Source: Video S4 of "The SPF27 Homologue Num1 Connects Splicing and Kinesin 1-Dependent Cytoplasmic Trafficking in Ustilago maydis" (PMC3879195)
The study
Num1 is the U. maydis homologue of SPF27, a core component of a spliceosome-associated complex. The authors delete the num1 gene and examine hyphal growth, the cell cycle, mRNA splicing and transport inside the cell.

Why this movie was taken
It shows the num1 deletion strain (AB33Δnum1); a companion movie shows the parent strain AB33 with num1 intact. Filamentous growth was induced by switching on the b genes in nitrate minimal medium, and the hypha was filmed 16 h later. Green is Rrm4:eGFP, expressed from its native promoter. Rrm4 is an RNA-binding protein needed for cytoplasmic mRNA transport in hyphae and known from earlier work to associate with early endosomes. Single panel, widefield fluorescence, GFP channel only; 500 ms exposures, about 1.2 s apart, for about 29 s in total. The printed clock is hrs:min:sec.msec; the usable frames run from 1.219 to 26.688 s. Scale bar 10 µm. Which end of the hypha is the growing tip is not stated for this movie.

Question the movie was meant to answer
How are Rrm4-labelled particles distributed in a hypha lacking num1, and how, if at all, do they move over time?

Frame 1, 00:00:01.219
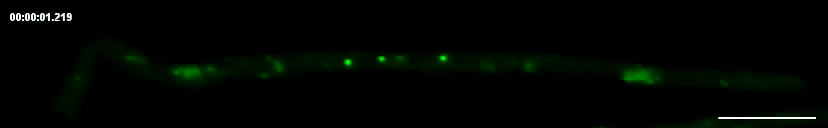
This hypha is a single long, thin fungal filament that depends on microtubule transport to supply its length. In wild-type *U. maydis*, Rrm4 binds mRNAs and rides on early endosomes, which kinesin-3 and dynein carry in both directions at around 2 µm/s, spreading transcripts and supporting growth at the tip. Num1 belongs to a spliceosome-associated complex, so its loss could disturb this traffic indirectly, through faulty splicing of transport components, or through a more direct role; the movie tests whether Rrm4 particles still spread out and move.

At this moment Rrm4 is unevenly distributed. It concentrates in two irregular patches a few micrometres long, each roughly 15–20 µm short of one end of the cell, while three compact, bright puncta and several fainter ones lie between them. The close-up shows one patch as uneven signal with small extensions, which probably means many Rrm4-carrying endosomes crowded together, although vacuolar autofluorescence or another compartment cannot be excluded without a second marker. Weak diffuse signal fills the rest of the cytoplasm, consistent with some unbound Rrm4 plus background, and neither end shows a strong accumulation. The three sharp puncta may be nearly stationary, since fast cargo would smear over about 1 µm during a 500 ms exposure, but only later frames can establish that.

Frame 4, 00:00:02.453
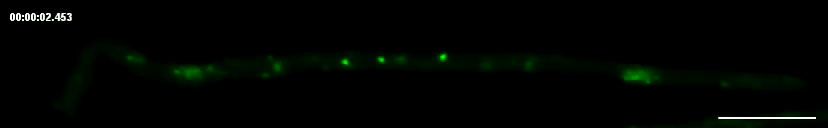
The Rrm4 particles of the main hypha barely move over this 1.2 s, so the brightest ones are not being carried processively along microtubules at this moment. An endosome running at the roughly 2 µm/s known from wild type would have covered about 2.5 µm. Here, the three compact puncta keep their order and almost their spacing, and the largest shift, in the punctum nearest the bent end, is only about 0.3 µm. This supports the earlier suspicion that they are nearly stationary, probably tethered, stalled or lacking active motors, though one interval could also catch a pause.

Both large patches also persist in place, including the small spot beside the one near the bend, so Rrm4 is not visibly dispersing from them. A faint spot within the bent end is lost, but whether it moved or left focus is unclear.

A second hypha, cut off by the field edge and presumably the same mutant, differs: one short streak disappears and a similar one lies about 3 µm farther along. If this is one endosome, it ran at about 2.5 µm/s, so fast transport may persist without Num1.

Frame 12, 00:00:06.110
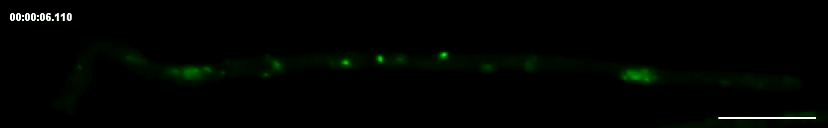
The Rrm4 particles stay confined over these 3.7 s, so the lack of transport seen earlier is unlikely to be just a brief pause. A continuous run at wild-type speed would cover about 7 µm, yet all three bright puncta end within about 0.2 µm of where they began. The middle one shifts about 0.3 µm toward the straight end, then drifts back past its starting point. That reversal looks like jitter on a tether or in crowded cytoplasm, although short motor-driven tugs could look similar.

Both large patches hold their positions, with no visible particle leaving them, which suggests Rrm4 is retained there. The elongated spot near the bend fades and blurs in place, more likely from focal drift than from transport. A faint spot becomes visible inside the bent arm by 6.110 s; it cannot be traced from another site, so it could be a dim mobile endosome or one entering focus. Some weak traffic therefore remains possible.

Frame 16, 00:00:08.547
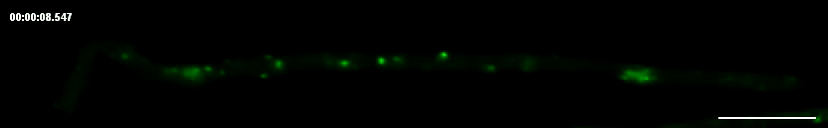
The main hypha still shows no sustained Rrm4 transport, but a few dimmer particles now make slow, short displacements. Over 2.4 s, in which a wild-type run would cover nearly 5 µm, the three bright puncta end within 0.1–0.2 µm of where they began. The faint particle beside the middle one shifts about 0.3 µm toward it, and a dim one on the straight-end side of the trio creeps about 0.3 µm toward that end. Such small moves in opposite directions argue against whole-cell drift; they probably reflect brief motor tugs or loose tethering.

The elongated spot near the bend becomes compact, its peak about 0.5–0.6 µm closer to the bend. This weakens the earlier focus-only explanation, although part of it may simply have left focus. The faint spot in the bent arm disappears within 1.2 s, so a fast, dim endosome remains possible. Both large patches persist without visibly releasing particles, so most of the visible Rrm4 stays where it was.

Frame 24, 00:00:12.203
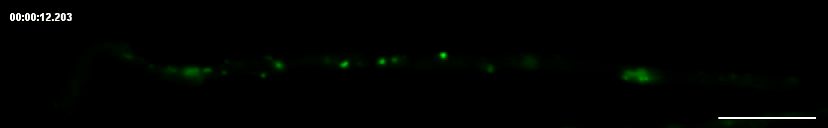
Most Rrm4 in the main hypha is still not travelling: over 3.7 s, the three bright puncta jitter by no more than about 0.2 µm and both large patches stay in place. The spot near the bend fades and spreads, and its peak slips roughly 0.6 µm back away from the bend, undoing its previous shift. That resembles a loosely held particle pulled both ways, although focus may contribute.

A faint punctum becomes visible between this spot and the nearest patch by 10.985 s and then stays put; its origin cannot be traced.

The second hypha at the field edge again behaves differently. Its bright spot is replaced between 8.547 and 9.750 s by a streak about 3 µm away. If this is one endosome, it ran at roughly 2.5 µm/s, and the streak fits motion blur. A second jump of this size strengthens the idea that fast Rrm4 transport is possible without Num1, so the immobility would be partial or vary between cells. The scale bar hides part of that hypha and its genotype is presumed, so this is tentative.

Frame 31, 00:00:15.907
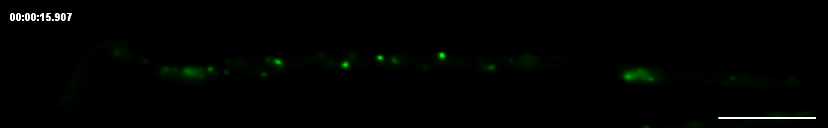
Most Rrm4 in the main hypha remains held in place, but one particle now makes a longer slow excursion. The spot near the bend creeps about 1.2 µm toward it over 3.7 s, mostly in the first 2.5 s, while fading. Its 0.3–0.5 µm/s is far below known endosome speed, and could reflect brief motor pulls against drag or a loose tether. A small carrier at the bend-side edge of the neighbouring patch shifts about 0.6 µm the same way by 13.438 s, still close to the patch.

Of the three bright puncta, two barely move and the middle one shifts about 0.4 µm, largely across the hypha, which looks like jitter rather than transport along it. A fourth punctum, between them and the bend-side patch, brightens more than its neighbours without travelling; carriers gathering there or a change of focus could explain it.

The patch nearer the straight end rearranges internally: one spot brightens at its inner end, and a lobe extends about 0.5 µm outward. With the moving edge carrier, this favours clustered, jostling Rrm4 carriers over one uniform compartment. Nothing visibly escapes.

Signal in the second hypha changes position between exposures, compatible with faster traffic, but individual particles cannot be traced.

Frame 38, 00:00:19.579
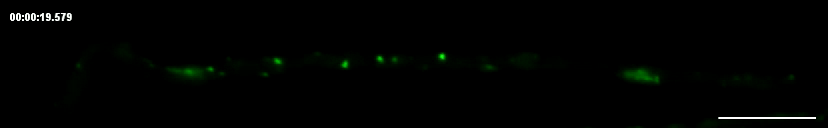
Small Rrm4 carriers in both patches are moving, although each patch as a whole stays put. In the one nearer the straight end, the spot that brightened at its inner end is lost within 1.2 s; it may have moved, merged or left focus. At the opposite side, a small spot holds place for about 2.5 s, then shifts roughly 0.6 µm outward, partly separating from the patch. In the bend-side patch, the edge carrier that had shifted outward returns about 1 µm inward by 18.360 s. Short moves out and back suggest carriers that motors can pull but that do not get free.

The bright puncta between the patches jitter by only about 0.1 µm. A dim neighbour of the bend-side patch creeps about 0.4 µm toward it, far slower than wild-type endosome transport. Compact spots emerge in the bent arm and near the straight end by 18.360 s and then barely move; they could be endosomes arriving and stopping, or entering focus.

In the second hypha, a compact particle advances about 1.4 µm by 17.126 s, and similar signal lies another 1.4 µm along at 18.360 s. If it is one particle, it moved at about 1.2 µm/s before stopping.

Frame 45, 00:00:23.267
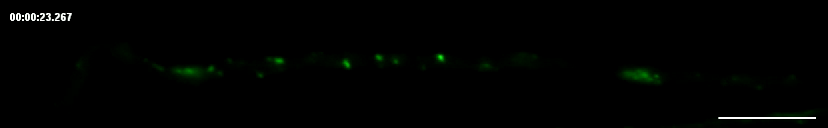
Most Rrm4 in the main hypha is still held locally, but one dim carrier near the bend probably makes this cell's fastest short run yet. For the first 1.2 s its signal stays put and becomes elongated; a compact spot then appears about 1.3 µm closer to the neighbouring patch, and afterwards it slips back slightly. If this is one particle, it averaged at least 1 µm/s before stopping, which suggests that motors can still engage, only briefly. A separate carrier emerging from the patch would look the same.

The bright puncta change shape more than position. One lengthens and tilts while its centre shifts only about 0.2 µm, and the one nearest that patch has a faint companion on its bend side. Several may therefore be pairs or small clusters of endosomes, jostling on a tether. In the patch nearer the straight end, the carrier that had shifted outward stays attached beside a second small spot, so it has not escaped. The spot near the straight end fades in place, with focus loss possible.

In the second hypha, a compact spot at the field edge is lost after 20.836 s and one appears about 2.6 µm away by 22.048 s, then hardly moves. One carrier running at about 2 µm/s and then pausing would fit.

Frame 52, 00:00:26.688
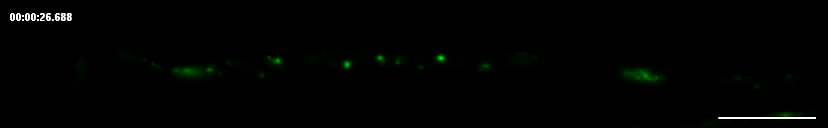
Most Rrm4 in the main hypha is still held in place as the usable sequence ends, whereas the second hypha again appears to carry a fast particle. There, a bright streak enters at the field edge by 25.469 s and is replaced 1.2 s later by one roughly 3.5–4 µm farther into the field. If this is one endosome, it ran at about 3 µm/s. Another jump of this kind strengthens the case that fast transport can occur without Num1, if that cell is the same mutant, so the defect is probably partial or variable.

In the main hypha, the three bright puncta shift by only about 0.1–0.2 µm. The elongated one becomes compact, as expected if clustered carriers close up or reorient, though focus may contribute. The patch nearer the straight end loses its distinct outer spots without visible escape. The spot near that end sharpens, then fades while creeping about 0.3–0.4 µm inward, making focus the likelier cause of its earlier fading.

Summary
In wild-type hyphae, Rrm4 carries mRNAs on early endosomes that kinesin-3 and dynein move along microtubules in both directions. In this num1 deletion hypha, most visible Rrm4 stays where it is. From 1.219 to 26.688 s, three bright puncta only jitter, usually by 0.1–0.4 µm between the times compared, and two larger patches persist, each roughly 15–20 µm from one end. The patches probably contain crowded endosomes: in both, small spots shift by 0.5–1 µm and rejoin or disappear after about 12 s, with no visible escape. Weaker movement remains. One particle near the bend creeps about 1.2 µm between 12.203 and 15.907 s, and a dim carrier probably jumps about 1.3 µm between 20.836 and 22.048 s before stopping. A second hypha at the field edge repeatedly shows jumps of about 2.5–4 µm in one interval, near 1–2.5, 8.5–10, 21–22 and 25.5–27 s, consistent with fast transport. In the main hypha, Rrm4 carriers seem mostly held, with brief motor engagement probably still possible.

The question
Rrm4 is unevenly distributed in two large patches and scattered puncta, with no strong accumulation at either end. Most of it shows no sustained directed movement; it jitters, creeps slowly or makes short runs. Comparing 1.219, 6.110, 12.203, 19.579 and 26.688 s shows the same main puncta and patches almost unmoved. The companion AB33 movie, taken at about 1 s intervals, looks very different: the particle pattern correlates only about 0.44 from one exposure to the next, against 0.91 here, and about 8% of its particles appear for a single exposure, against almost none here. One bright AB33 cluster travels more than 5 µm in about 5 s, although a few spots there also stay still. The movie therefore answers the question well for the bright particles of this hypha. Dim, fast carriers could be missed with 500 ms exposures every 1.2 s, and one hypha per strain cannot show how general the defect is, or how num1 loss causes it. Num1 acts in splicing and also interacts with kinesin-1 (PMC5832149), which delivers dynein to microtubule plus ends (PMC4148197), so both an indirect and a more direct route are possible.

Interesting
1. Repeated jumps in the second hypha suggest that motors and tracks can still support runs of about 2–3 µm/s without Num1, so the defect may vary between cells. Confidence is moderate that fast traffic occurs there and low for its meaning: the cell is partly hidden, its genotype is presumed, and particles are matched across single intervals. Faster imaging and kymographs of many mutant hyphae would test this.

2. The two patches rearrange internally yet persist. They could be trapped endosome clusters, perhaps around septa, vacuoles or nuclei; the companion movie of the endosome marker Yup1 in this mutant is described as showing vesicles accumulating at tips and around misplaced septa. Confidence is moderate for clustering and low for the cause. Markers for early endosomes, septa, vacuoles, nuclei and microtubules would identify them, and photobleaching a patch would show whether Rrm4 exchanges.

3. The bright puncta stay compact while diffuse signal dims and the patches lose about half their brightness, and one further punctum gains contrast in place between about 5 and 15 s. Rrm4 may remain stably bound to tethered clusters. Confidence is low, because bleaching, autofluorescence and focus could contribute. Super-resolution imaging, photobleaching recovery and tracking after microtubule depolymerization could separate stable binding, tethering and weak motor pulling.

